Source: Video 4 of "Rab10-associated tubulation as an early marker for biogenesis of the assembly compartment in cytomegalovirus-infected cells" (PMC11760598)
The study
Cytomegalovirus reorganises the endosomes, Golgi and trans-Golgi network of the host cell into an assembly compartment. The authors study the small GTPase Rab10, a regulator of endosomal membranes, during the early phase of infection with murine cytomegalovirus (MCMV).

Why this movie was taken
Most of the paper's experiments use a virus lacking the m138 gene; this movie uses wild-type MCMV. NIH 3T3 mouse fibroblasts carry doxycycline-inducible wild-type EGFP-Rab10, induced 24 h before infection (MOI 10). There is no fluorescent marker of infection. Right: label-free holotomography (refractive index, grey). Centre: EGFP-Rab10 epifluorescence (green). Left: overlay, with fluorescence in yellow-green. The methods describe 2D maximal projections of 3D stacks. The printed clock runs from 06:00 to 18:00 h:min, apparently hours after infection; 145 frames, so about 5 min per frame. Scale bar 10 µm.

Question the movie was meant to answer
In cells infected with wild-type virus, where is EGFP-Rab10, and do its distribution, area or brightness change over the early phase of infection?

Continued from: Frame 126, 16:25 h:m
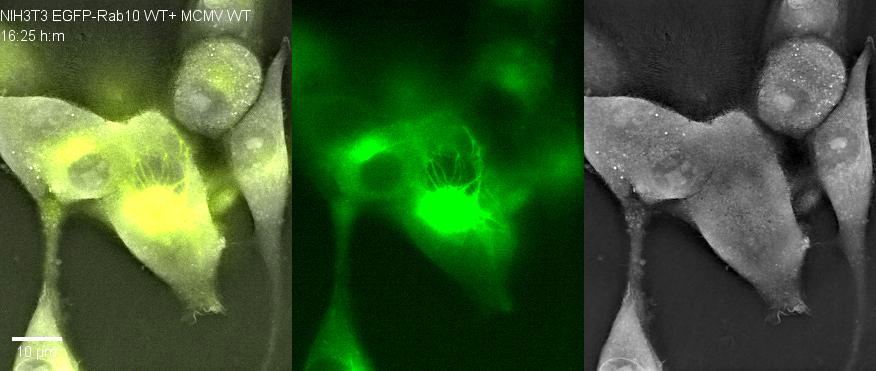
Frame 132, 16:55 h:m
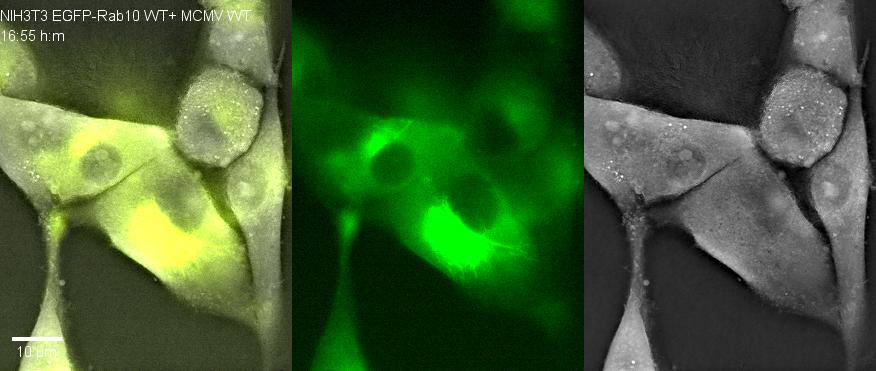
The large fibroblast pushes toward its lower tip, and its nucleus catches up with the Rab10 mass. The nucleus moves about 12 µm and the mass about 6 µm, so the mass changes from leading the nucleus to lying along its flank, stretched to roughly 14 µm. Its longer outline therefore probably reflects reshaping, not clear growth. Separate forces on nucleus and membranes again fit.

The tubule fan turns over during this movement: some tubules loop around the nuclear margin at 16:35, most are gone by 16:40-16:45, and new ones point forward past the nucleus by 16:50-16:55. Motor-driven tubules are probably being redirected as microtubules shift, though focus may hide others.

The cell's frayed tip broadens and reaches the spindle cell, narrowing the gap to a slit. Behind it, the left-hand cell occupies the vacated corner along a sharpening boundary; its Rab10 focus loosens into patches with a thin tubule, so tubulation is not unique to the large cell. The viral contribution remains unproven.

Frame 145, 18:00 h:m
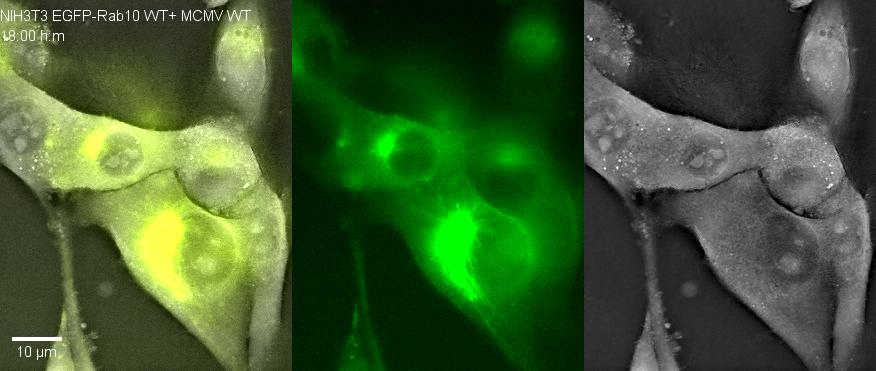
The large fibroblast drives its nucleus past its Rab10 membranes: the nucleus advances about 12 µm toward the lower tip while the mass shifts only 2-3 µm. The mass therefore reshapes into a crescent along the nuclear flank, roughly 18 µm long and narrower. Centrosomal anchoring with separate forces on the nucleus fits again. Tubules cross the upper nucleus at 17:15, form a partial collar at 17:30, then run into the lower tip by 17:50; fewer are evident at 18:00, so turnover continues.

In the tapering lower cell, a Rab10 focus in the stretched process travels some 14 µm toward the cell body, elongating and breaking into faint spots by 17:50, probably through retraction or microtubule transport. The left-hand cell regathers its focus. The rounded cell makes blebs at 17:40 and largely reabsorbs them by 17:50.

By 18 h, Rab10 remains mainly juxtanuclear. The large cell enlarged its pool steadily from 07:20 to about 12:05 and has then held it for six hours without sustained growth. The lack of uninfected controls leaves viral cause unresolved, and saturation hides any later change in brightness.

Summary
Rab10 marks a mobile membrane system beside the nucleus, probably recycling-endosome and Golgi-region membranes held near the centrosome by microtubule motors. At 06:00, several fibroblasts already have a juxtanuclear patch over a cytoplasmic haze. In the large fibroblast the patch weakens to a minimum at 07:20, then enlarges almost steadily to about 150 µm² by 12:05, even as it changes shape: arc at 08:20, broad cap at 10:05, elongated cluster at 11:45, aster-like mass at 12:00. Until about 10:00 the cell's haze does not rise, so Rab10 is redistributing onto gathered membranes; later the haze rises too. The mass then persists to 18:00 without sustained growth, and is drawn into a crescent about 18 µm long as the nucleus advances past it. Its core lasts for hours while its tubules turn over within minutes. The upper left-hand cell keeps a smaller focus that grows modestly; other patches tighten, loosen or blur. Inward dynein transport balanced by outward kinesin pulling would explain this, but neither motor is labelled.

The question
The movie answers location and change, but not cause. Rab10 is mainly juxtanuclear from 06:00 to 18:00, with a haze and, from about 10:30, tubules. In the large cell, area and total signal above haze rise several-fold between 07:20 and 12:05, then level off. Most of the rise precedes display saturation, which begins near noon and hides later brightness; focus and cell thickness may still contribute. Only a few cells can be followed, and they do not rise equally. The timing fits fixed-cell work, where Rab10 is barely visible beside the nucleus of uninfected fibroblasts, forms aggregates from 4-6 h after infection and large ones in about 90% of infected cells by 16 h, and gathers even when a mutant virus prevents rounding (PMC7516400). The paper's three other movies, with virus lacking m138, also show juxtanuclear Rab10 brightening. So the mass is probably the early assembly compartment, but without uninfected cells, an infection marker or organelle markers this movie cannot show that MCMV causes it.

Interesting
1. The pool sends out Rab10-positive tubules from 10:30, many from 11:40, with a sustained fan at 15:55-16:25; one thin tubule also appears in another cell. They could be recycling carriers leaving the gathered membranes. In other work, blocking SNX27, Retromer or ESCPE-1 prevents Rab10 membranes from gathering in infected cells (PMC11445146), so tubulation may help build the pool as well as leave it. I am confident of the tubules, unsure of their cargo or viral dependence. Test: fast imaging with microtubule and recycling-cargo markers, KIF13 depletion, and mock-infected controls.

2. The nucleus moves independently of the Rab10 membranes, in the neighbour by 09:00 and in the large cell at 16:30-18:00. This suggests centrosomal anchoring with separate forces on the nucleus. The movement is clear; the anchor is a guess. Test: label centrosomes and nuclei, then disrupt dynein or nuclear-cytoskeletal linkers.

3. Rounding has different outcomes. A Rab10-poor left-hand cell blebs vigorously from 12:50, stops by about 14:20 and later flattens, whereas the neighbour rounds at 09:15, turns granular, never respreads and collapses into ragged lumps by 14:50. I am fairly sure of both outcomes; death of the neighbour and any viral role are inferred. Test: compare frequencies in mock and infected cells, with death reporters, an infection reporter and ROCK inhibition.

